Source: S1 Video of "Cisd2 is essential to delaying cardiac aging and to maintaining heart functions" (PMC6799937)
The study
The authors compare wild-type mice, mice lacking Cisd2 (a small iron-sulfur protein of the endoplasmic/sarcoplasmic reticulum and mitochondrial outer membrane) and mice carrying extra copies of Cisd2, and ask what the protein does in the heart and in cardiac aging. Part of the work uses single heart muscle cells isolated from adult animals.

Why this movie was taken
It is the wild-type example in a set of three calcium movies, one per genotype (wild type, knockout, transgenic). It shows a representative primary cardiomyocyte from a 3-month-old male wild-type mouse, loaded with the calcium dye Fluo-4 AM (green, brighter when calcium rises) and imaged by confocal microscopy during spontaneous activity; no stimulus is described. Single panel. The paper gives a sampling rate of 100 measures per second, but no clock or scale bar is printed, and the movie's playback speed and the real interval between its frames are not stated.

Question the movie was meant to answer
Does the calcium signal change over time in an unstimulated wild-type cardiomyocyte, and if so, where in the cell and how?

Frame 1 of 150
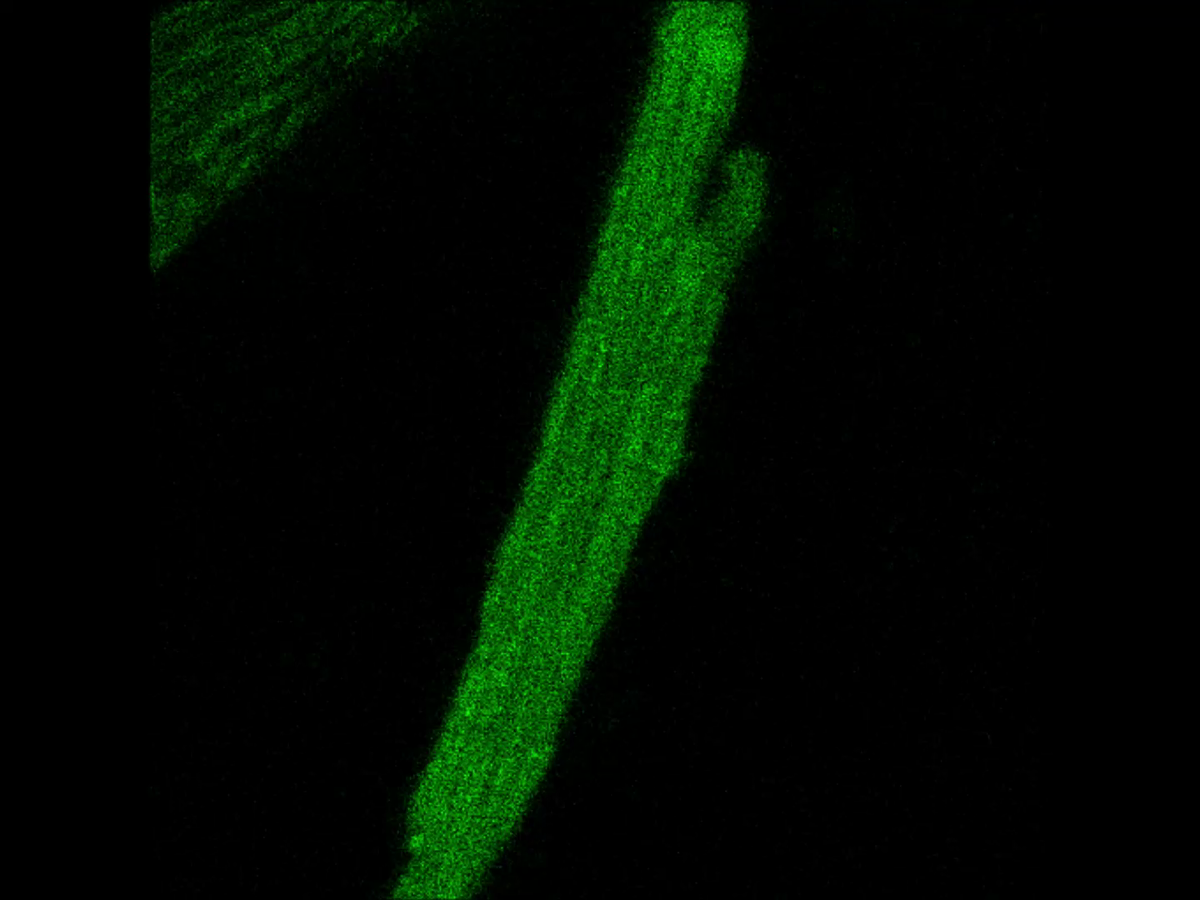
The main cell is an adult ventricular-type cardiomyocyte, a rod packed lengthwise with myofibrils and rows of mitochondria, which probably account for the faint streaks along its axis. Its short side branch, with a blunt free end, is probably where it once joined a neighbour through an intercalated disc. Part of a second, dimmer and more streaked cell lies nearby without touching it in this plane.

In such cells, an action potential normally opens L-type calcium channels in the T-tubules. The small influx opens ryanodine receptors on the sarcoplasmic reticulum almost simultaneously along the cell; the released calcium drives contraction, then SERCA pumps it back and the sodium-calcium exchanger expels the rest. Without pacing, the store can also release calcium by itself, as local sparks or as waves passed from one release site to the next. Cisd2 sits in the reticulum and outer mitochondrial membranes, so this wild-type cell is the reference for how well calcium is held and cleared.

Here Fluo-4 is moderately bright from end to end with no wavefront, but a patch about a third of the shaft's width stands out near the shaft's edge beyond the side branch. It is wider than a typical single spark, so a cluster of release sites has probably just opened there. The rest of the cell is extended and probably between releases, though one frame of a non-ratiometric dye cannot establish its resting calcium level.

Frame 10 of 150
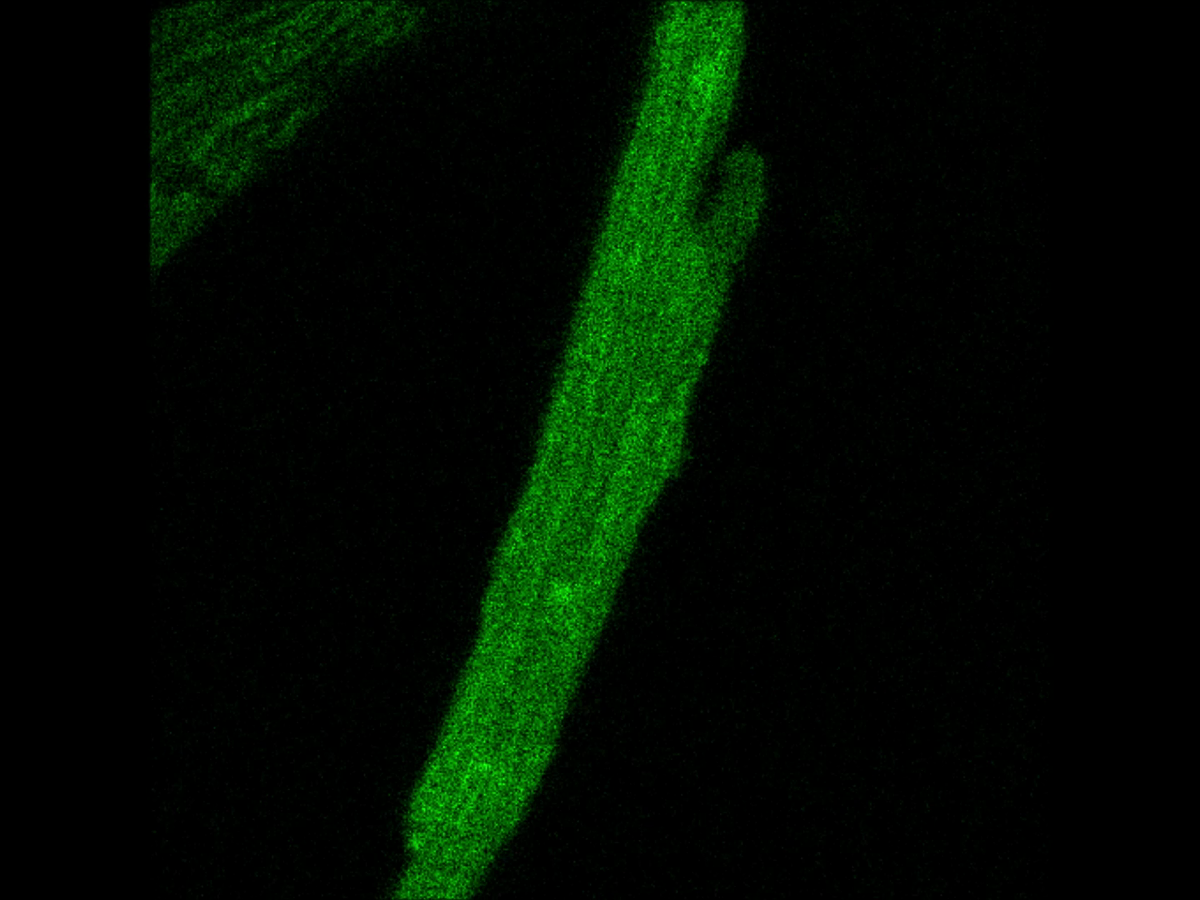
The cell fires a spontaneous calcium release that spreads as a wave and is then cleared. At frame 4 Fluo-4 is low almost everywhere, with only a weak rise at the unbranched visible tip. By frame 7 it is bright, more than twice its resting level, through the branched end and most of the shaft, stopping at a sharp, oblique front, while a second bright zone lies at the tip where the weak rise was. The stretch between is still dim, as expected if two waves were converging, each passed on as released calcium opens ryanodine receptors ahead. An action potential would normally raise calcium along the whole cell almost together. The unchanged neighbour argues against a lighting change.

Each image is held for three frames, so frame 9 is the image of frame 7, and neither the front's speed nor its passage through the dim stretch can be judged. By frame 10 calcium is back near its starting level, probably through SERCA, helped by the sodium-calcium exchanger. Three small bright spots, near the former front, toward the unbranched end and beyond the side branch, are probably sparks or small clusters of sites still releasing.

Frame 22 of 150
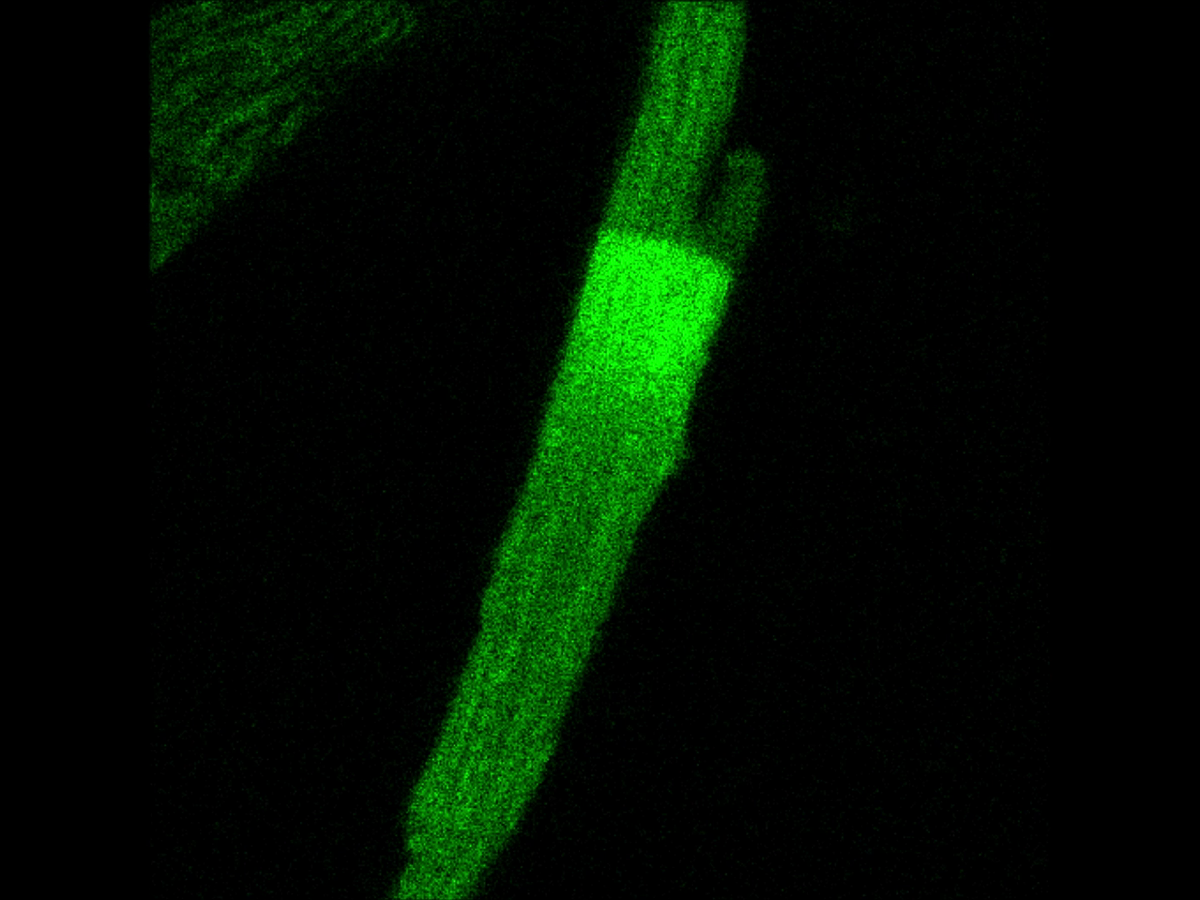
The resting cell launches a second release, and this time it is a single calcium wave running lengthwise toward the branched end. Fluo-4 stays low and even through frame 18. By frame 20 a bright band lies near the unbranched end, and by frame 22 it has reached the base of the side branch. Its start was not captured, but it probably began at or beyond the unbranched visible end, which is already dimming at frame 20.

The abrupt front, lying across the cell's axis, fits ryanodine receptors opening in turn as calcium reaches each row of release sites. The graded rear marks clearance, probably mostly by SERCA, so one part of the cell recovers while the next releases. The tissue ahead and the neighbour stay dim, which argues against an action potential or a lighting change.

The small spot seen earlier is gone by frame 14, as expected of a brief local release, and no wave grew from it.

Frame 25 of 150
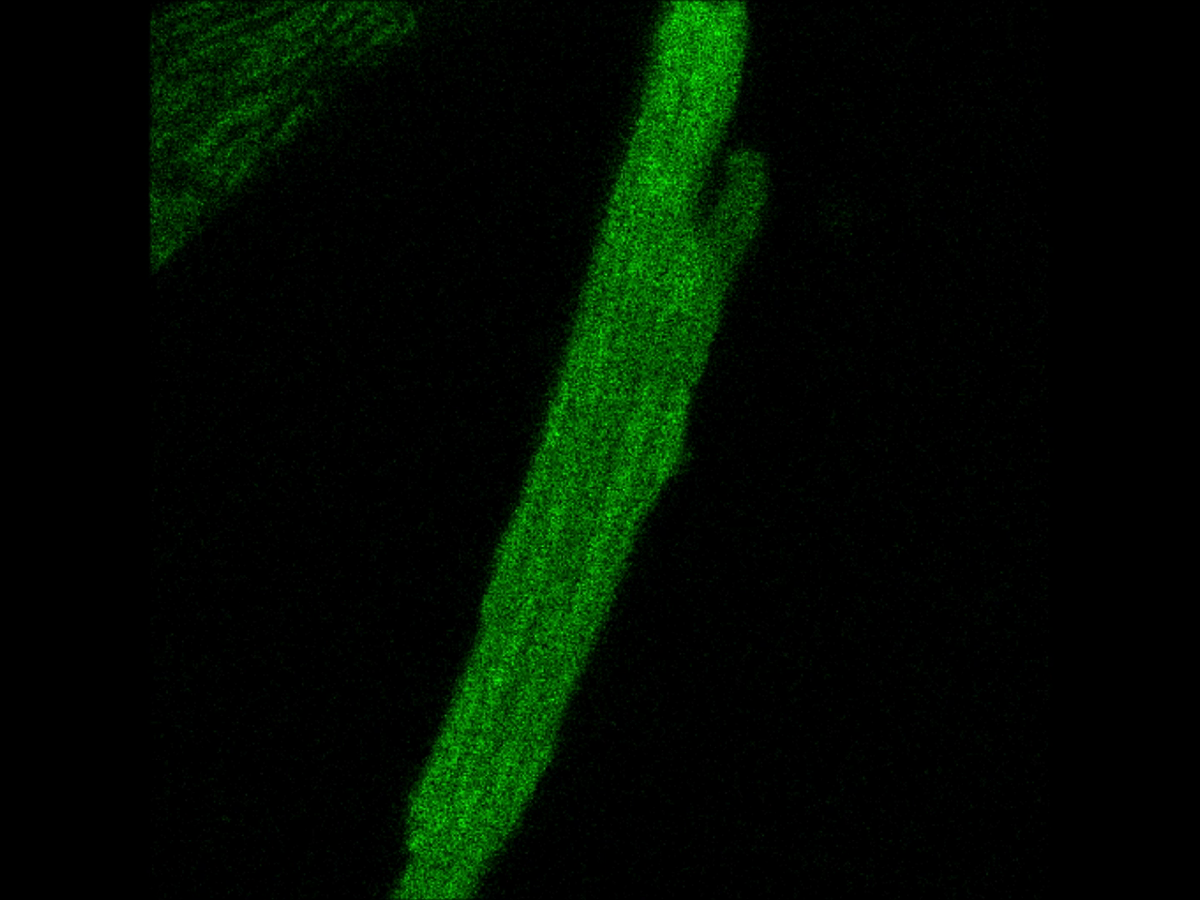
The calcium wave has finished crossing the visible cell, and the branched end is now clearing its calcium. Fluo-4 has lost its sharp front by frame 25. What remains is a shallow gradient, brightest in the main shaft beyond the side branch and falling back toward the already recovered shaft. The last region to release should be the last to recover, so this supports travel toward the branched end. The front's final passage was not captured, and frame 24 appears to repeat frame 22, so the wave need not have paused there.

The side branch is at most slightly brighter than before, so whether its own release sites fired or calcium simply spread in from the shaft is unclear.

Behind the wave, no second release appears. The emptied store and recovering ryanodine receptors probably keep those sites from reopening while SERCA refills the reticulum. The cell's outline hardly changes, so any accompanying contraction is too small or local to read here.

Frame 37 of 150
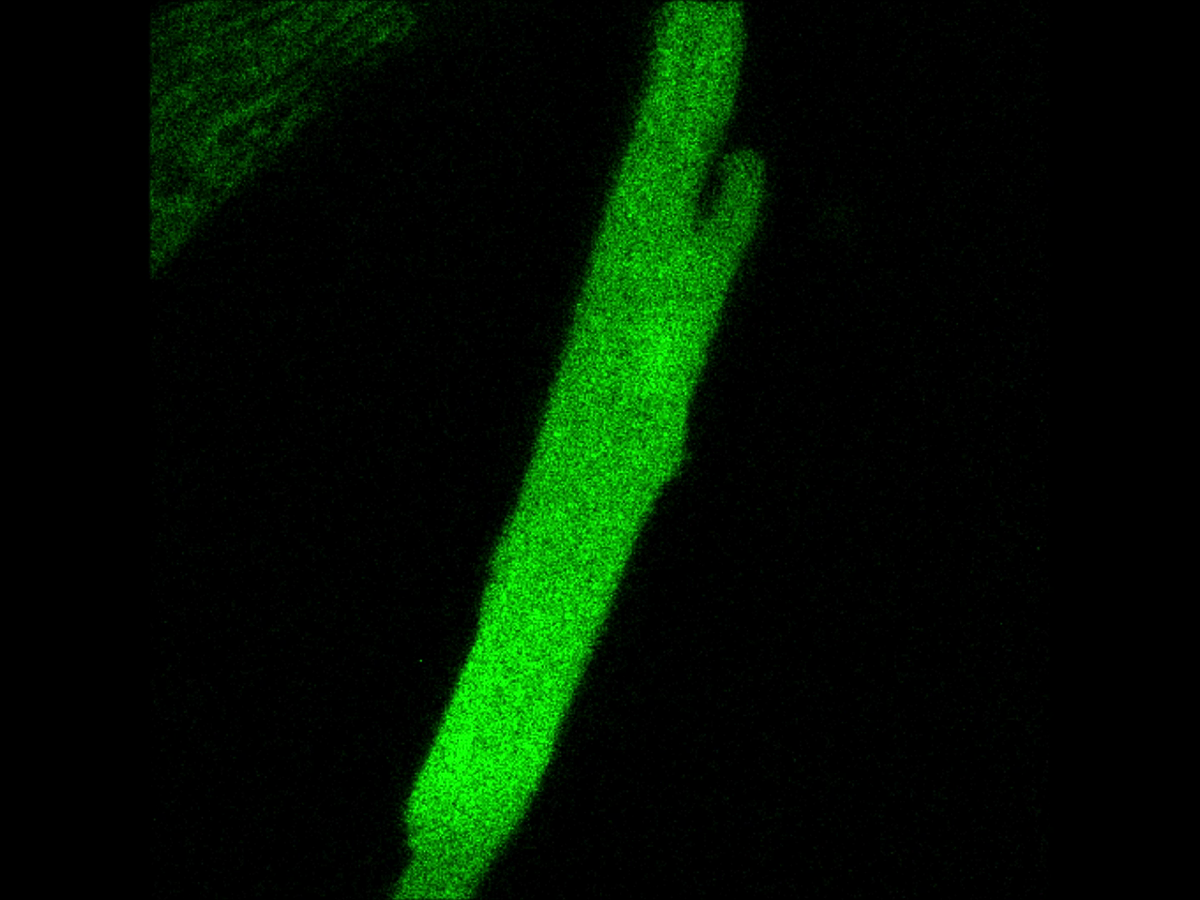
The cell finishes clearing the previous wave, makes a local release that fails, then produces a much larger calcium rise. Fluo-4 is low by frame 29. In frame 31 a patch lights up at the base of the side branch; frame 33 may repeat that image, and by frame 35 the patch has faded without spreading. This region was among the last to release in the previous wave, so its store and ryanodine receptors were probably still recovering, too few to ignite neighbouring sites. A tiny spot beside it persists in frame 35.

By frame 37 calcium is raised along nearly the whole cell, including the side branch, and peaks toward the unbranched end, just before a dimmer tip. That pattern fits a wave running away from the branch and nearing the tip, opposite to the last one, with SERCA already clearing behind it. But the rise falls between frames, so a near-synchronous, action-potential-like release, or several merging waves, remains possible. The neighbour stays dim.

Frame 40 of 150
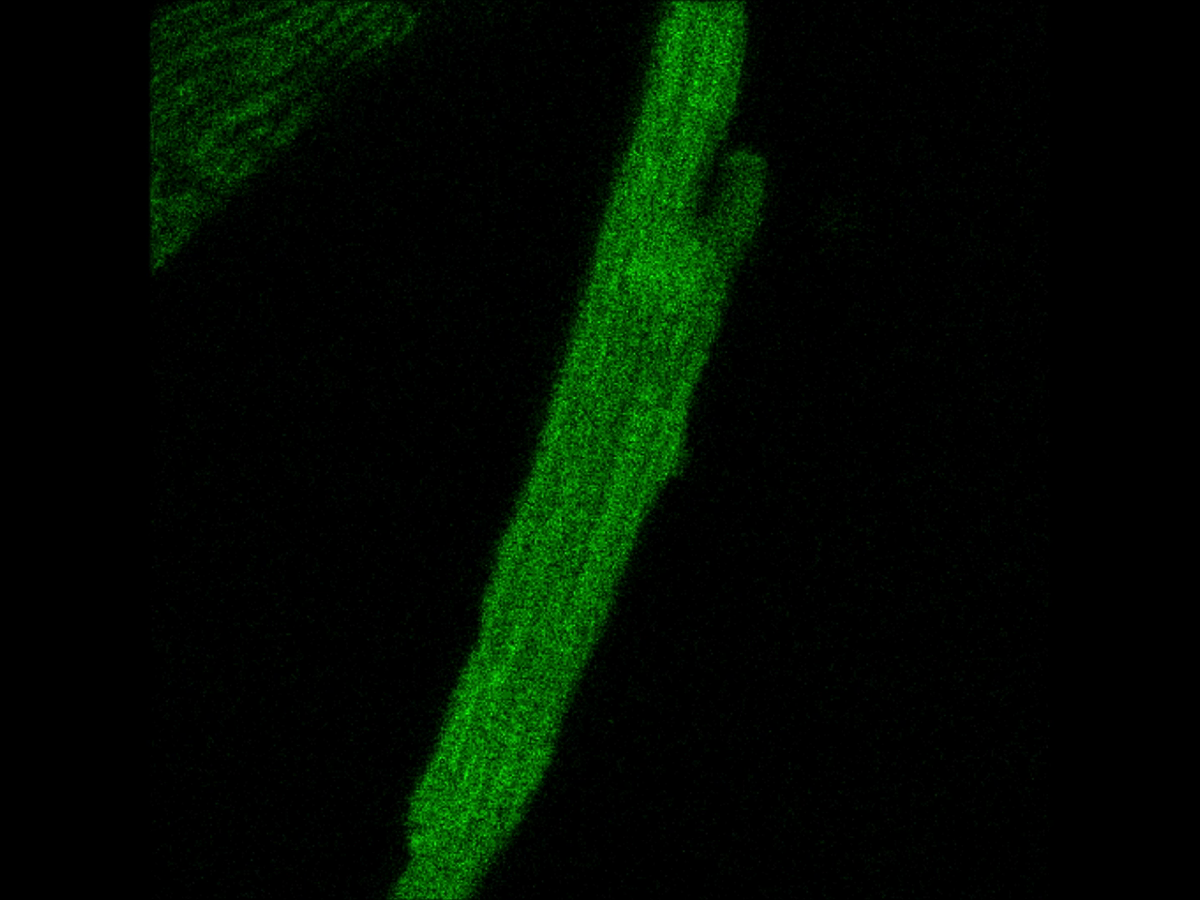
The cell has cleared the large calcium rise. By frame 40 Fluo-4 has fallen back along the whole shaft, most steeply toward the unbranched end, where it was brightest. SERCA probably returns most of this calcium to the reticulum, with the sodium-calcium exchanger expelling the rest. As the cytosolic signal falls, the lengthwise streaks show again, probably dye distributed among myofibrils and mitochondria.

The unbranched tip is no brighter than the middle, so no trailing gradient remains to confirm that a wave ended there; a near-synchronous release is still possible. The shaft beside the base of the branch stays slightly brighter, close to where the local release failed earlier. It may be clearing more slowly or releasing a little again, and one frame cannot separate these.

A small notch on the shaft's edge lies slightly farther from the branch than in frame 37, perhaps because sarcomeres are relaxing as calcium falls, though a small focus shift could look similar.

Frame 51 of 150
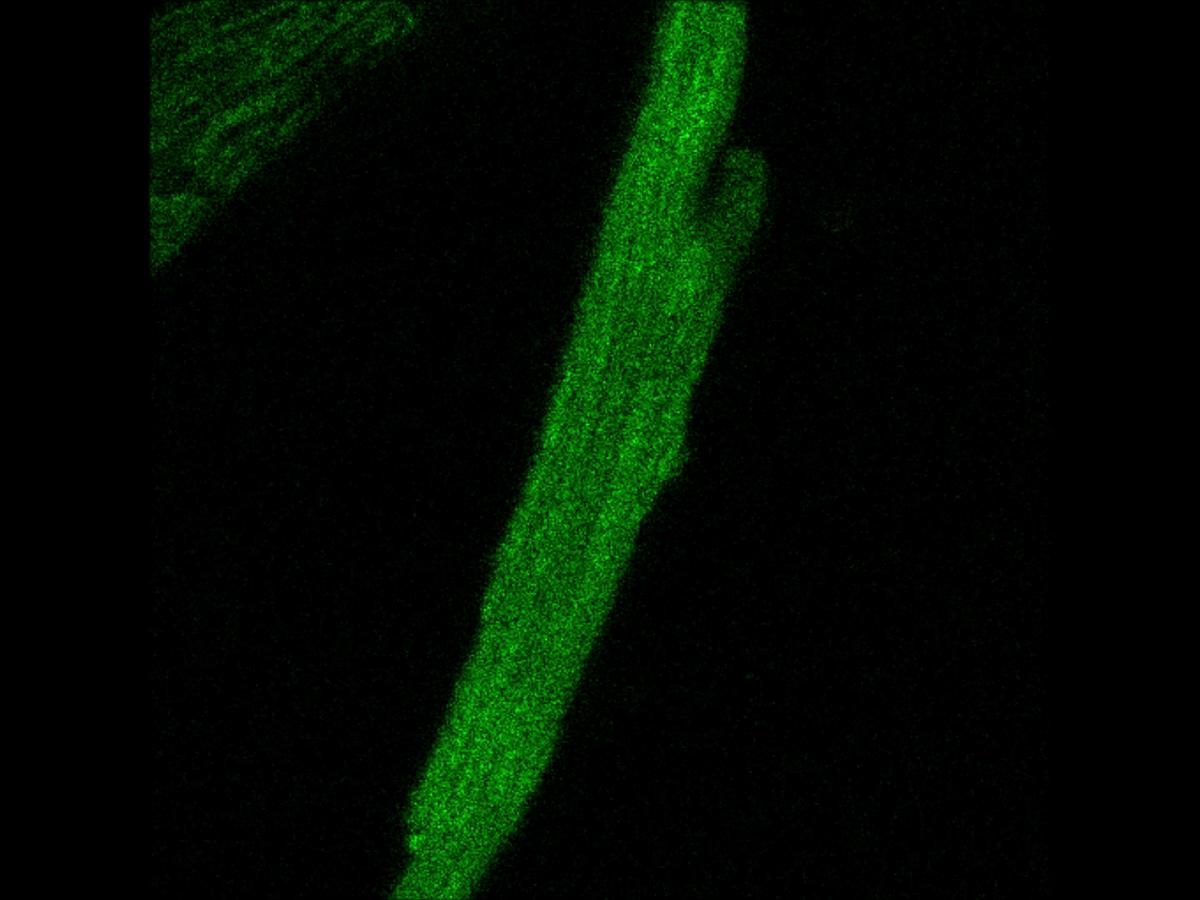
The cell is in a quiet interval between large releases: no wave or cell-wide calcium rise appears from frame 40 to frame 51. The raised patch at the base of the side branch is the last remnant of activity. Frame 42 only repeats the image of frame 40, and by frame 44 the patch has blended into the shaft without a moving front, so SERCA probably removed this calcium faster than neighbouring ryanodine receptors could be recruited. Whether the patch was slow clearance or a small extra release stays open.

During this pause the reticulum is probably refilling and its ryanodine receptors regaining sensitivity, though cytosolic Fluo-4 cannot report the store directly. Local activity returns by frames 49-51, which show one image: Fluo-4 rises by about a quarter in a broad patch of the shaft beyond the branch and in another toward the unbranched end. These are probably weak releases from clusters of sites, as the cell was quiet at frame 46. A tiny spot at the edge near the unbranched tip persists across several frames, so it is probably a structure or trapped dye rather than a brief spark.

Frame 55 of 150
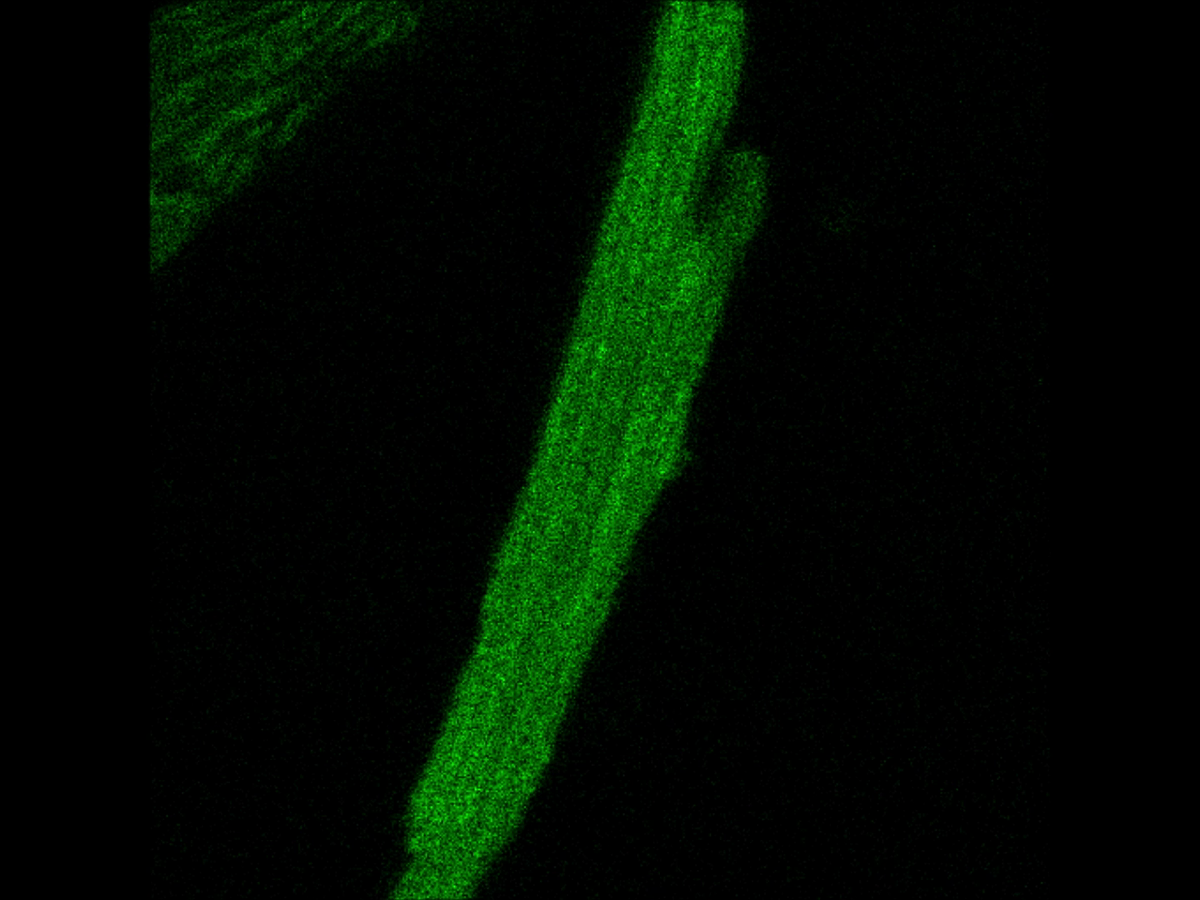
The cell breaks its pause with another large release that reaches every visible part, including the side branch, and then clears it. Fluo-4 goes from near rest at frame 51 to high along the whole cell at frame 52, with no front or unreleased stretch. This could be a near-synchronous release, perhaps from a spontaneous action potential opening L-type channels along the T-tubules. However, calcium is about 2.4 times its resting level toward the unbranched end but only 1.5 times beyond the branch, so a fast wave running away from the branch, caught late, fits equally well. The branch brightens far more than during the earlier wave toward it, but it did so behind the front at frame 7 too, so this does not separate the two.

Frame 54 is the same image, so it does not establish a plateau. By frame 55 calcium is near its starting level throughout, with no trailing gradient, probably through SERCA and the sodium-calcium exchanger acting along the whole cell. The neighbour stays dim. A notch near the unbranched end sits slightly nearer the branch while calcium is high and returns by frame 55, so the cell probably shortens a little and relaxes.

